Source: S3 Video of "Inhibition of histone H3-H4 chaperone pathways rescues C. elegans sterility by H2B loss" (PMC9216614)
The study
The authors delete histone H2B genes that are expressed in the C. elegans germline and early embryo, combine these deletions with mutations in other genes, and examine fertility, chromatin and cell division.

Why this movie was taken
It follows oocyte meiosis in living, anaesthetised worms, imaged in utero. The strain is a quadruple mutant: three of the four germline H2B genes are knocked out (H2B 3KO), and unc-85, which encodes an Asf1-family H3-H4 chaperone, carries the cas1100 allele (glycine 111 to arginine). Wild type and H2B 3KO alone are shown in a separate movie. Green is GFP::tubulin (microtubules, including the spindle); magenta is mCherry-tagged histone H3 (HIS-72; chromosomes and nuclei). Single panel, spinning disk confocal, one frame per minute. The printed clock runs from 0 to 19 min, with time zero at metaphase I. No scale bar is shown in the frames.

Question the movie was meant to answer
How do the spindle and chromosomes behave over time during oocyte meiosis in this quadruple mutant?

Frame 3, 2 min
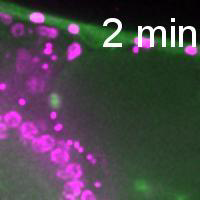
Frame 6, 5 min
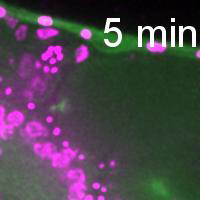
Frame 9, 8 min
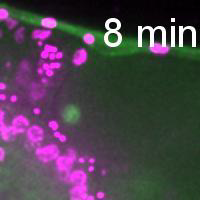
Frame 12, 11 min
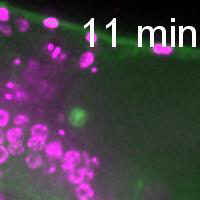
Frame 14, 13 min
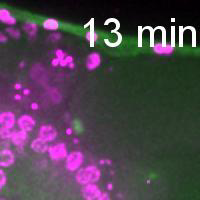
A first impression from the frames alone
HIS-72 is barely detectable on meiotic chromosomes, then becomes visible in the probable female pronucleus. Frames: condensed oocyte chromosomes, where signal per volume should be high, show only faint HIS-72, while the compact sperm nuclei and germline nuclei are very bright. HIS-72 becomes a distinct round body interior to the spindle remnant only at 17-19 min. Established: H3.3 can be imported into pronuclei once their envelopes form. Inference: oocyte chromatin may carry little tagged H3.3 during the divisions and be loaded after meiosis. My earlier notes found it bright on chromosomes of H2B 3KO alone and faint in wild type, so the unc-85 allele may restore a normal H3.3 level when H2B is scarce. Display scaling, depth and saturation could also explain the contrast.

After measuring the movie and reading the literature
Oocyte chromosomes look histone-poor until the pronucleus forms
In one mutant worm egg, tagged histone H3.3 is barely visible on the dividing chromosomes and appears when the egg nucleus re-forms; the one wild-type egg filmed shows the same order, and import of this histone into the new nucleus was described in 2006.

What could not be tested comes first: there is no DNA dye, no z-stack, no unc-85 single mutant, display settings are unknown, and every genotype is one oocyte.

Oocyte chromosomes at metaphase I hold four genome copies in a few micrometres, so a histone tag ought to be conspicuous. In this quadruple mutant it is not. The spindle rises 37-66 display levels over ooplasm while sperm and most neighbouring nuclei clip at 255. Even this may be tubulin light: late midzone microtubules have a magenta/green ratio of 0.46-0.64, at least as high as the spindle's 0.37-0.41. No chromosome signal can be measured in the spindle core. Faint poles and a polar body show HIS-72 is low on this display, not absent.

The pronuclear half is firmer. Magenta climbs from 10 to 25, 42 and 53 at 16, 17 and 18 min, then 44, while control spots stay at 2-9; there is no green there. Import after envelope formation fits, but movement into the plane is not excluded, the nucleus did not measurably grow, and it is not brighter than the uncorrected metaphase I spindle.

In the one wild-type oocyte the order is the same: +20/+13 on the spindle, +80 in the pronucleus, and Fig 2F agrees. So the order does not need the mutations. It did not repeat in S6 (+40 then +31) or in the S5 control (+133 then +118 to +99), which is an H2B double knockout. Ooi and colleagues reported HIS-72 in mature sperm, on oocyte chromatin in both divisions, and imported into both pronuclei as envelopes form; a later study also found H3.3 in oocyte chromatin. The import is known. Nearly H3.3-free oocyte chromatin is not supported, and loading onto DNA is unseen.

The remaining lead is strain difference. Chromosomes are plain in 3 of 3 H2B-mutant panels with normal unc-85 and weaker in 2 of 2 with cas1100. But bleed differs severalfold between movies, and scaling to each movie's pronucleus removes a consistent pattern. Fig 5E shows a bright pronucleus with cas1100. The paper finds lower nuclear HIS-74 and chromatin H3 in the quadruple, while H4 per DNA is not raised in 3KO and falls below wild type in the quadruple: a reduction below normal, not a restoration. Matched exposures with a DNA dye, including unc-85 alone, would decide. Overall: a true observation, mostly display and known biology.

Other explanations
(1) Display and bleed create the contrast. For: clipping; S3 spindle magenta fully accounted for by midzone bleed. Against: sperm are at least 3 times the uncorrected spindle, and pronuclear signal has no green. As full explanation about 10%; as a large contributor to the chromosome half about 60%. (2) Focus. Against: MI spindle with chromosome slots is in focus. About 5% for faint chromosomes; about 20% for part of the pronuclear rise. (3) unc-85(cas1100) lowers HIS-72 on oocyte chromatin from an H2B-loss excess. For: chromosomes plainly visible in 3 of 3 H2B-mutant panels with normal unc-85 (3KO, 2KO control, oncohistone) and weaker in 2 of 2 with cas1100 (S3, S6). Against: one oocyte per panel, unknown scaling, S5 at 25 C with spindle R/G 0.40-0.55 in the oncohistone, close to midzone bleed 0.38-0.52 in its neighbour panel; scaled to each movie's own pronucleus after bleed correction the ratio is about 0.14 WT, 0.33 S5 control, 0.6 S6, about 0 S3 (my arithmetic), so no consistent unc-85 effect; Fig 5E shows a bright pronucleus in Mut II; cas1100. A real effect about 25%. (4) 'Restored to normal': about 10%; H4/DAPI is not raised in 3KO and is below WT in the quadruple. (5) Tag dosage differences: cannot tell.

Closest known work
PMC1484599 (Ooi 2006, opened by passages): HIS-72::GFP in mature sperm, on chromatin of oocytes completing MI and MII, imported into both pronuclei as soon as envelopes form. Same: protein, stages, in utero. Differs: GFP transgene, no histone mutants, and meiotic chromosome signal reported as visible. PMC10081851 (opened by passages): H3.3 and H3 retained in sperm and oocyte chromatin; argues against H3.3-poor oocytes. PMC9216614 (source, opened): UNC-85 and H3-H4 balance, by HIS-74, ChIP and H4. PMC7706726, PMC6361200, PMC6555832: search openings only. Left as new: only an untested strain difference in HIS-72 on meiotic chromosomes.

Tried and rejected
Automatic tracking in S6 jumped to other objects and late 3KO tracking drifted; hand-placed centres used instead. Normalising to somatic nuclei failed: most clip. Pixel-level R minus G rejected: blocky chroma. One WT midzone point (frame 11, ratio 26) landed on a nucleus and is discarded. Earlier wording that the pronucleus enlarges is withdrawn. Bleed differs by movie: midzone R/G 0.02-0.11 WT, 0.15-0.30 S6, 0.38-0.52 S5 control, 0.46-0.64 S3, so raw levels cannot be compared across strains.

